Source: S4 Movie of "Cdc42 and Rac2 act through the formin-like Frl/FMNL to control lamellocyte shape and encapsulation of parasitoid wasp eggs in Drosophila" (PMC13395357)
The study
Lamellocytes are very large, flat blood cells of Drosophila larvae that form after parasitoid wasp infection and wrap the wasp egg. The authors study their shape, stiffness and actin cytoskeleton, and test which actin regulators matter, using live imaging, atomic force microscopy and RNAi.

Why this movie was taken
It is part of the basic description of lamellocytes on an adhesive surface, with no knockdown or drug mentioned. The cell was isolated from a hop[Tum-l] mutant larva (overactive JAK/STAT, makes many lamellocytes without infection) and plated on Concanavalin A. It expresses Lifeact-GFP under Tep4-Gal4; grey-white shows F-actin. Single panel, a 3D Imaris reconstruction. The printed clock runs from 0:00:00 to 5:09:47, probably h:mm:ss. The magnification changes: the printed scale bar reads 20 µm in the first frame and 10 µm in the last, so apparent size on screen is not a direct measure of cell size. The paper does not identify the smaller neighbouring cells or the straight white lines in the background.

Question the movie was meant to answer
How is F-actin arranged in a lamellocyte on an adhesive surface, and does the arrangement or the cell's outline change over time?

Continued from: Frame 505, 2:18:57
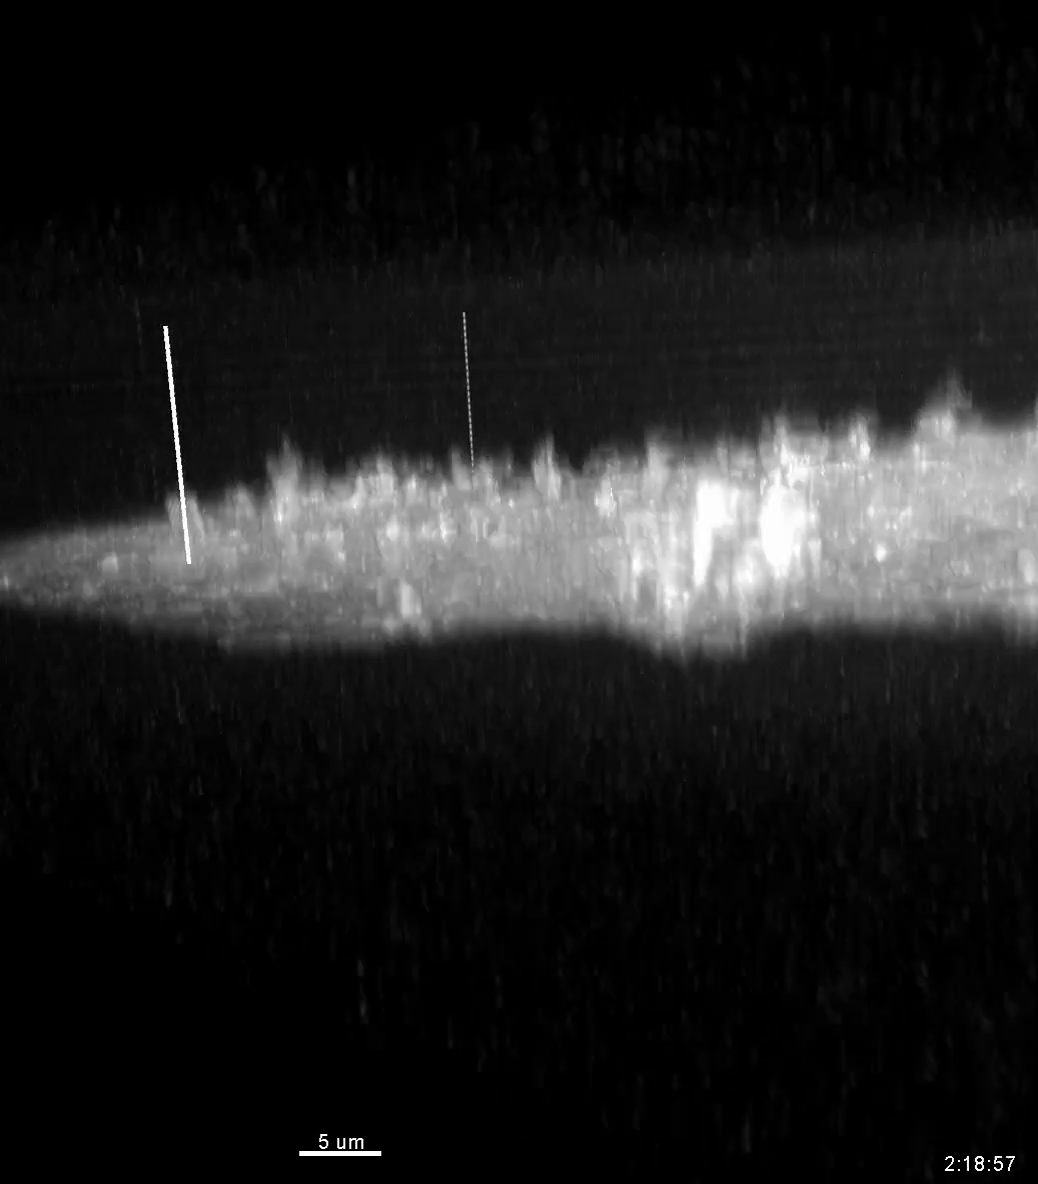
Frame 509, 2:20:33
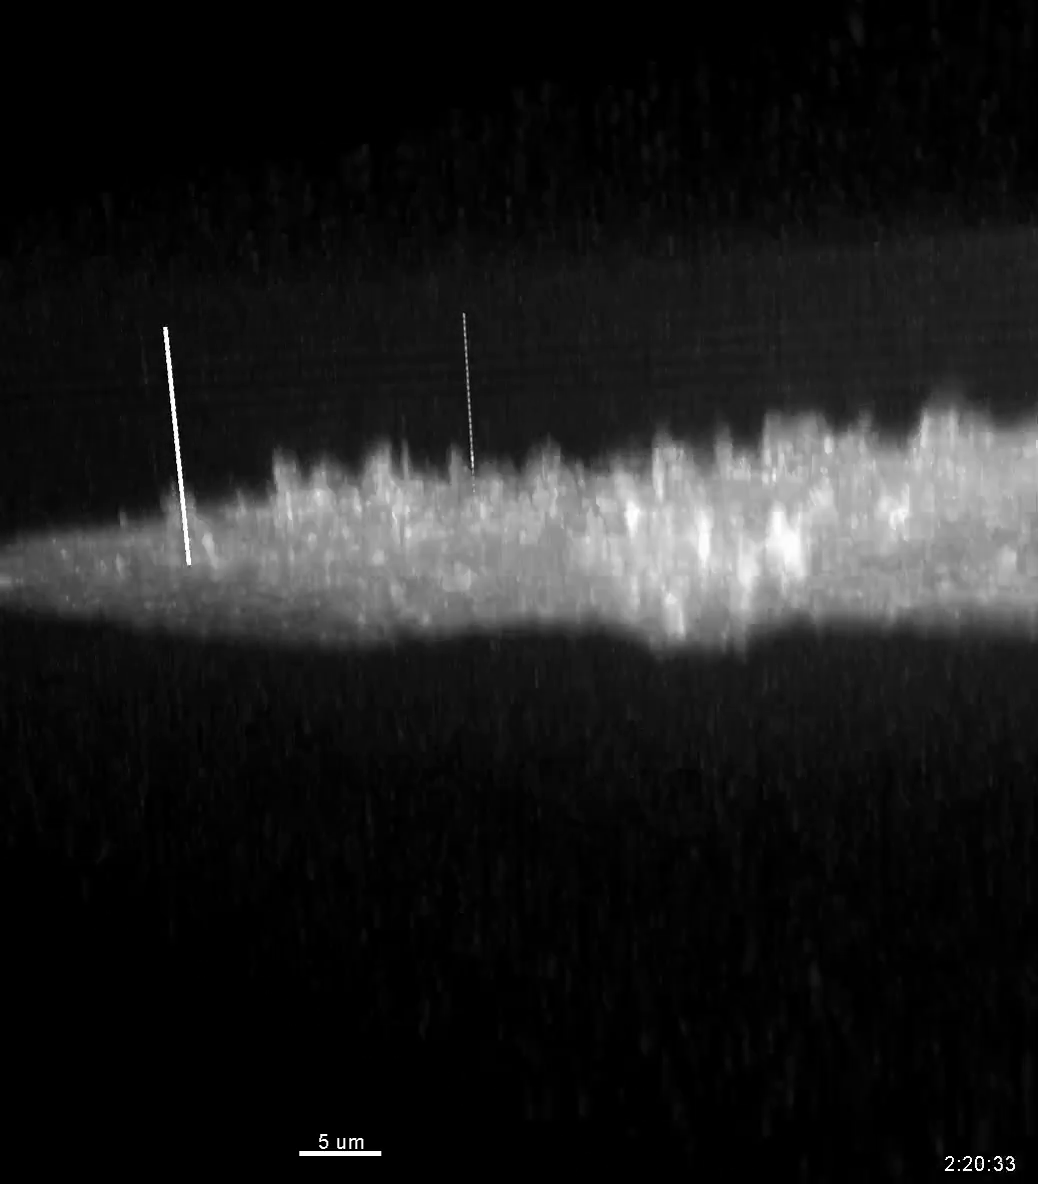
The lamellocyte takes down its two large ruffle folds one after the other within 96 seconds, so even its tallest actin-rich folds are short-lived. The fold nearer the tapered end loses most of its F-actin signal in the first 48 seconds and does not recover when the whole sheet, briefly dimmer and blurrier, brightens again; only a thin strand about 3 µm tall remains there. Its neighbour is still strong at 48 seconds, then shrinks from about 5.5 to about 3 µm. This staggered loss again favours local control: each fold may lose its actin, or fall back onto the upper surface and spread its actin among the several smaller upright pieces now present, including one near the margin.

The bulge beneath keeps its place against the background lines, and this time the view is steady, so the ruffle does not travel during this collapse. Along the far profile, some ridges persist while a broader one about 3 µm wide forms, so surface folds also differ in lifetime.

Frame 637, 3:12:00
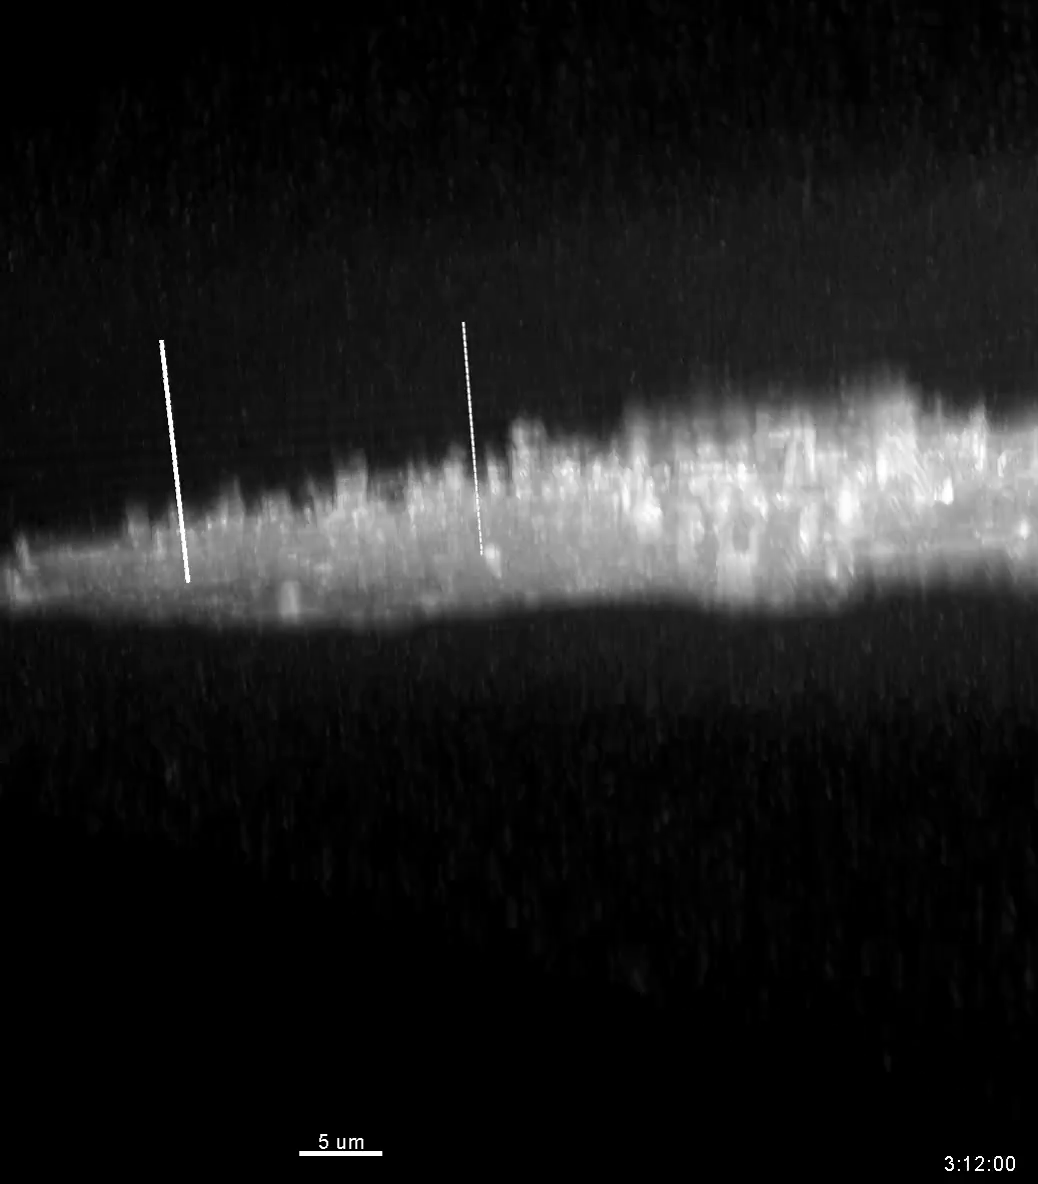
The lamellocyte rebuilds its flank ruffle at least twice in these 51 minutes, so this region repeatedly assembles F-actin while individual folds remain temporary. Only smaller upright pieces remain at about 2:28. A strong fold about 4 by 7 µm stands nearer the tapered end by 2:38 and weakens by 2:43, while an actin-rich fold builds on the other side. At about 2:51 both sides are strong together, so they do not simply alternate. By 2:54 the far side holds a still stronger mass, roughly 9 µm from the first fold.

That mass narrows from about 2:57 and is weak by 3:04. A looser actin-rich band returns at the same place between 3:07 and 3:10, then breaks up by 3:12. Whole-sheet dimming exaggerates some of these lows, but the compact mass is also missing when the sheet is bright again, so its break-up is real. Repeated rounds of branched-actin assembly and collapse along the ruffle are a probable cause.

By 3:12 the actin is spread among many small folds, one resembling a hollow loop near the margin. Ridges also reach the tapered end, which was smoother before, so folding is not restricted to a fixed zone. The bulge beneath the ruffle sits about 4 µm farther from the tapered end, but slight tilting or drift could contribute, so migration is not established.

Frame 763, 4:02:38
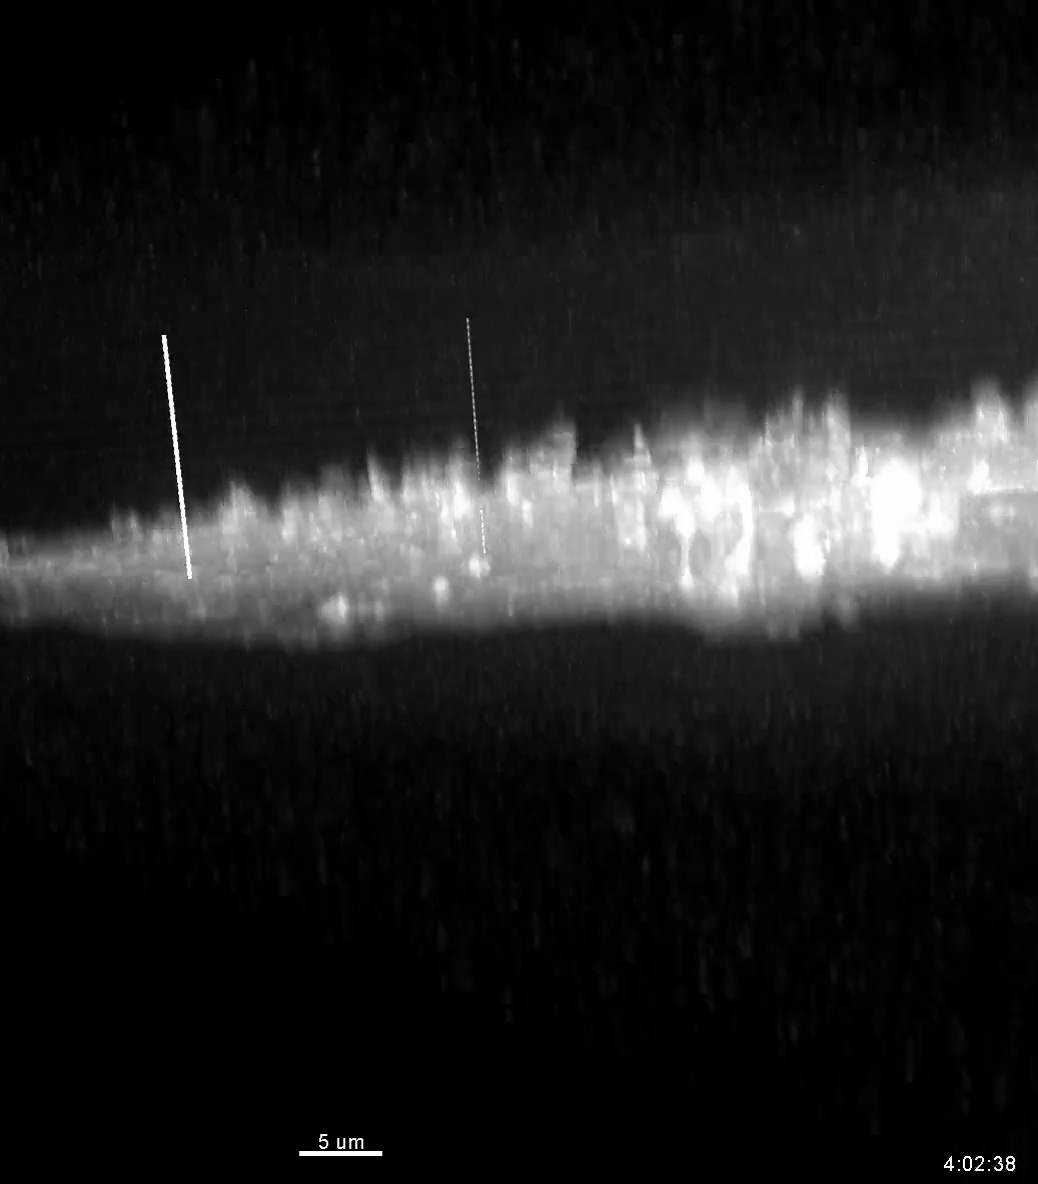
The lamellocyte rebuilds its flank ruffle on a larger scale, with F-actin again accumulating on both sides at once. Two actin-rich groups about 11 µm apart emerge by 3:20 from the small folds seen at 3:12, and grow into broad masses by 3:29 to 3:38. By 3:46 they have broken into narrower upright pieces. The low signal at 3:54 is partly a dimming of the whole sheet, but this break-up came first and is probably real. By 4:02 a branched frame with hollow gaps, about 4 µm wide, stands nearer the tapered end, and compact masses stand on the other side. Branched-actin assembly into curling folds would probably do this. The simultaneous growth suggests that the two sides can share an upstream signal, though it does not show one.

Several small foci now lie near the margin toward the tapered end; their role is unknown. That end is smoother again, so its ridges were temporary. The bulge beneath the ruffle stays within about 2 µm, which argues against sustained migration.

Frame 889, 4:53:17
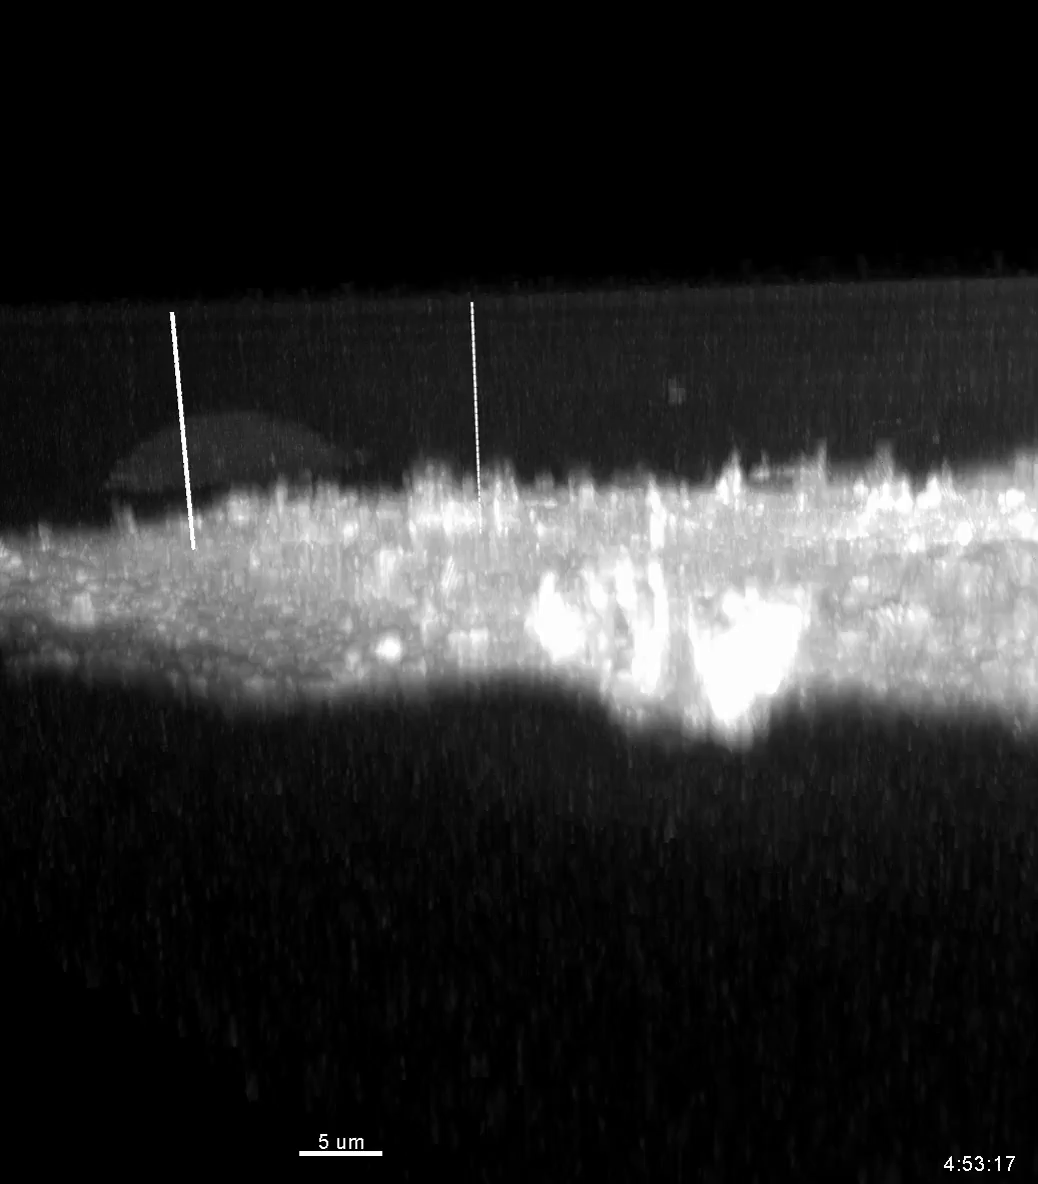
The lamellocyte now keeps one large F-actin accumulation in its flank ruffle for at least 34 minutes. The side away from the tapered end weakens by 4:11, regrows into a broad mass by 4:19 and stays strong, ending as a wedge about 7 by 9 µm. Sustained branched-actin assembly, or several stacked folds replacing one another, could maintain it; its signal is saturated, so its interior cannot be read. This qualifies my view that the ruffle consists only of short-lived folds. The other side still turns over: its branched frame breaks up by 4:19, is weak at 4:27, dense at 4:36, a hollow loop at 4:45 and separate upright strands by 4:53. The two sides are thus probably regulated separately.

On the far profile, a fold about 4 µm tall is clear at 4:36 and gone by 4:45. Beyond the tapered end, a faint dome-shaped cell about 15 µm wide becomes visible from about 4:20 and strengthens, with nothing seen there at the start. It may have settled there or begun to express Lifeact-GFP.

The ruffle and its bulge shift several micrometres toward the tapered end, and the bulge deepens, but the view is tilting upward, so neither migration nor margin advance is established. The sheet's thicker appearance has the same cause.

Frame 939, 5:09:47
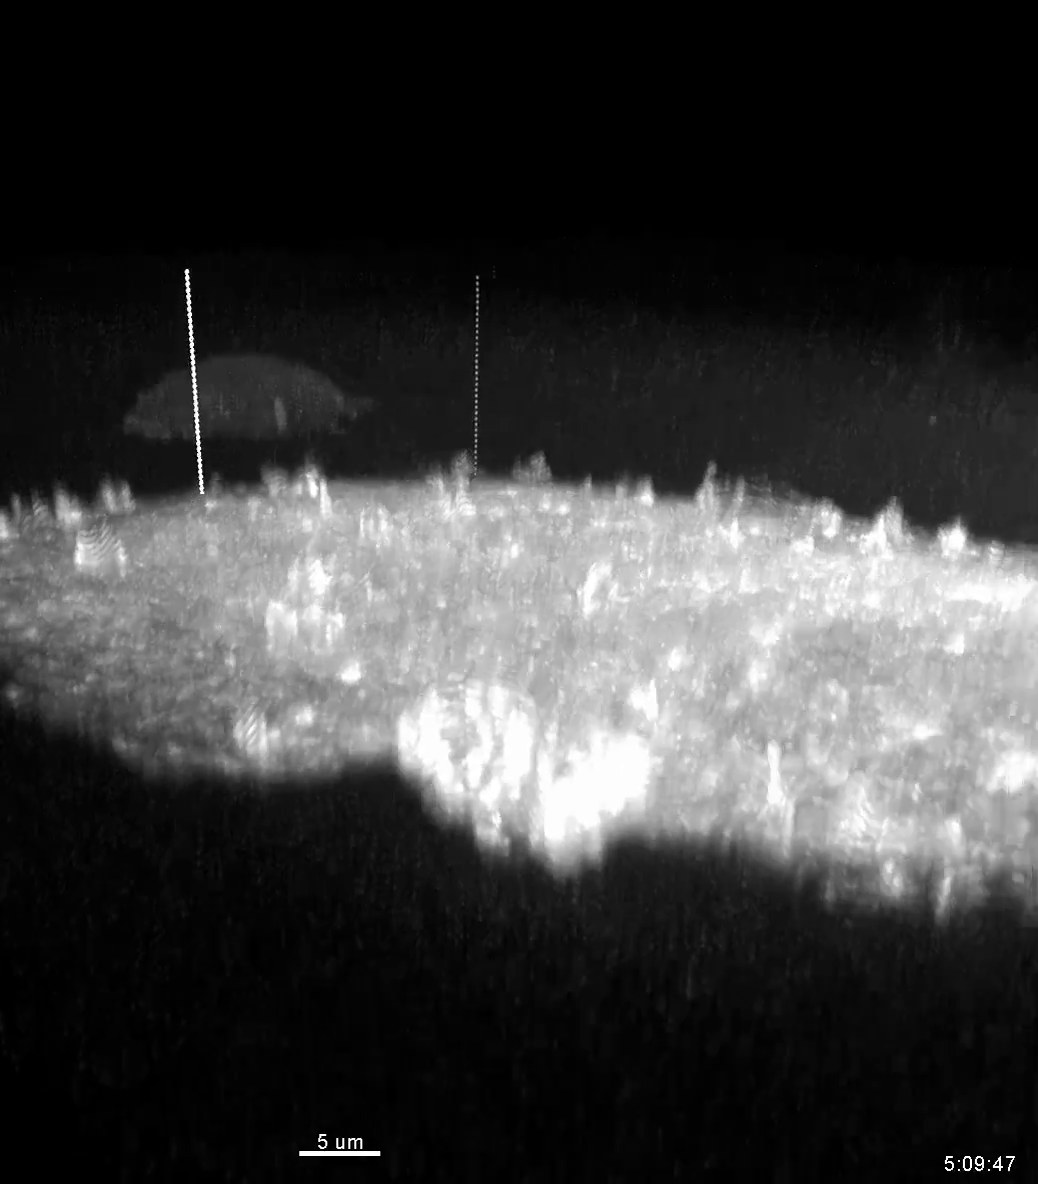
The lamellocyte briefly fills the gap between the two sides of its flank ruffle with F-actin, then opens it again. Both sides thicken by 4:59:42 and form a nearly continuous mass about 17 µm wide by 5:02:55. By 5:09:47 the side nearer the tapered end has reopened into upright strands and a hollow loop, while the other stays dense but more ragged. That side has thus stayed actin-rich for about 50 minutes. Their joint growth weakens my suggestion of separate regulation. Overlapping waves of branched-actin assembly could explain it, as could folds pressed together.

Elsewhere, folds up to about 4 µm tall on the far profile at 4:56:30 are mostly lower by 5:02:55, while a cluster builds toward the tapered end. Fine stripes in some folds are probably rendering, not fibres.

The clock has stopped during the final tilt, so the broader sheet is not spreading. The part in view remains spread, though its far end is out of view: a broadly stable sheet with a continually remade, folded actin surface.

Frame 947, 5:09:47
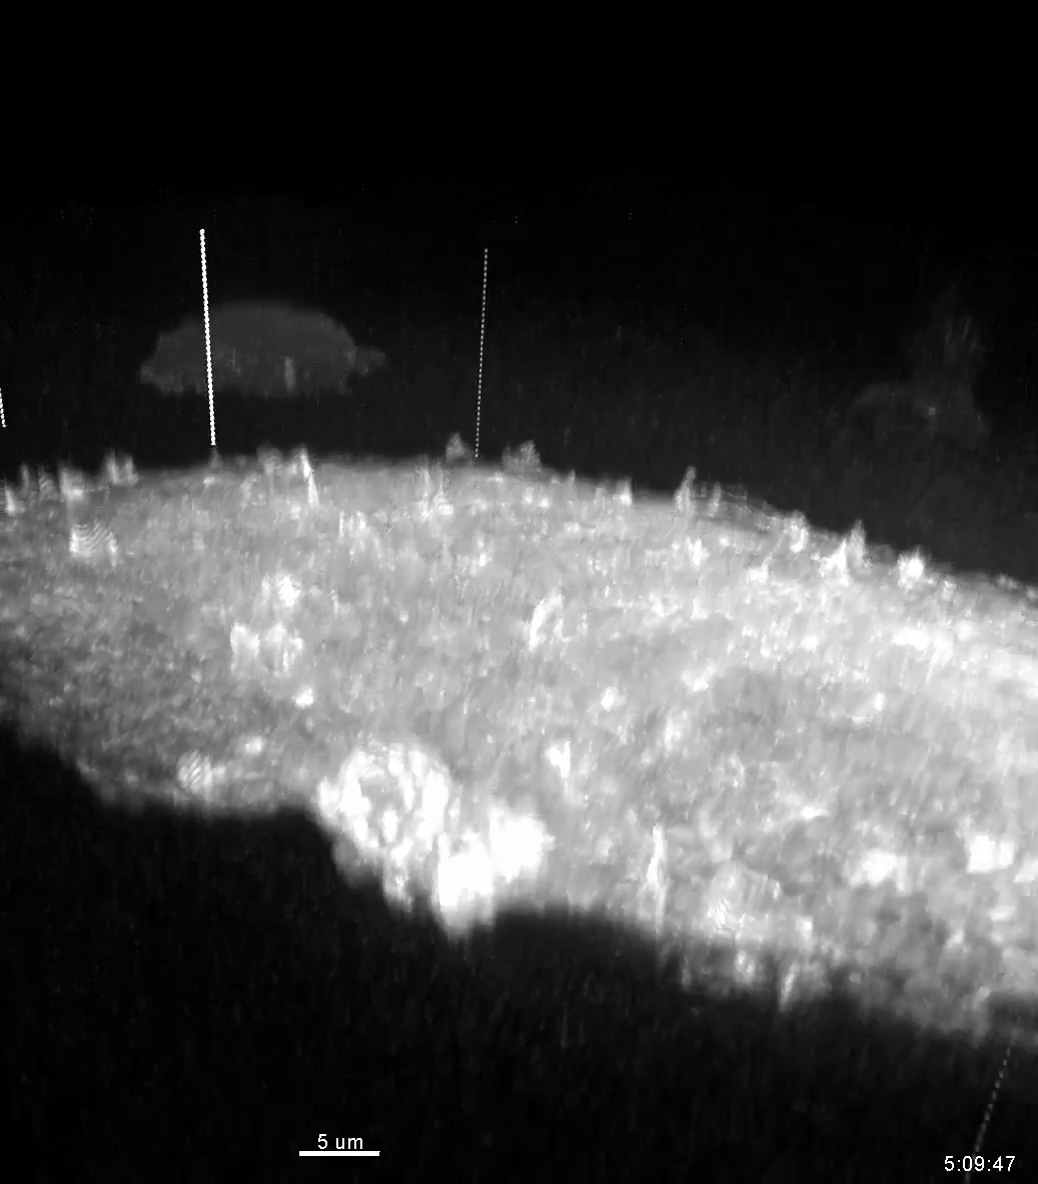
The lamellocyte has not changed: the clock stays at 5:09:47 and the view only tilts and turns further toward the upper surface, so the broader sheet is not spreading and the shift of the ruffle is not migration.

The higher view does help to read the ruffle. On the side nearer the tapered end, the upright F-actin pieces border a hollow in an incomplete ring about 8 µm across, as a curled or cup-like fold would. The dense side, a single wedge from lower down, now resolves into two adjoining lobes. That favours several folds packed together over one solid actin mass, and probably explains how this side stayed actin-rich for about 50 minutes even if individual folds turned over.

Away from the ruffle, F-actin remains a continuous mesh dotted with small folds, one a narrow loop about 3 µm long, and no long stress fibres cross the part in view.

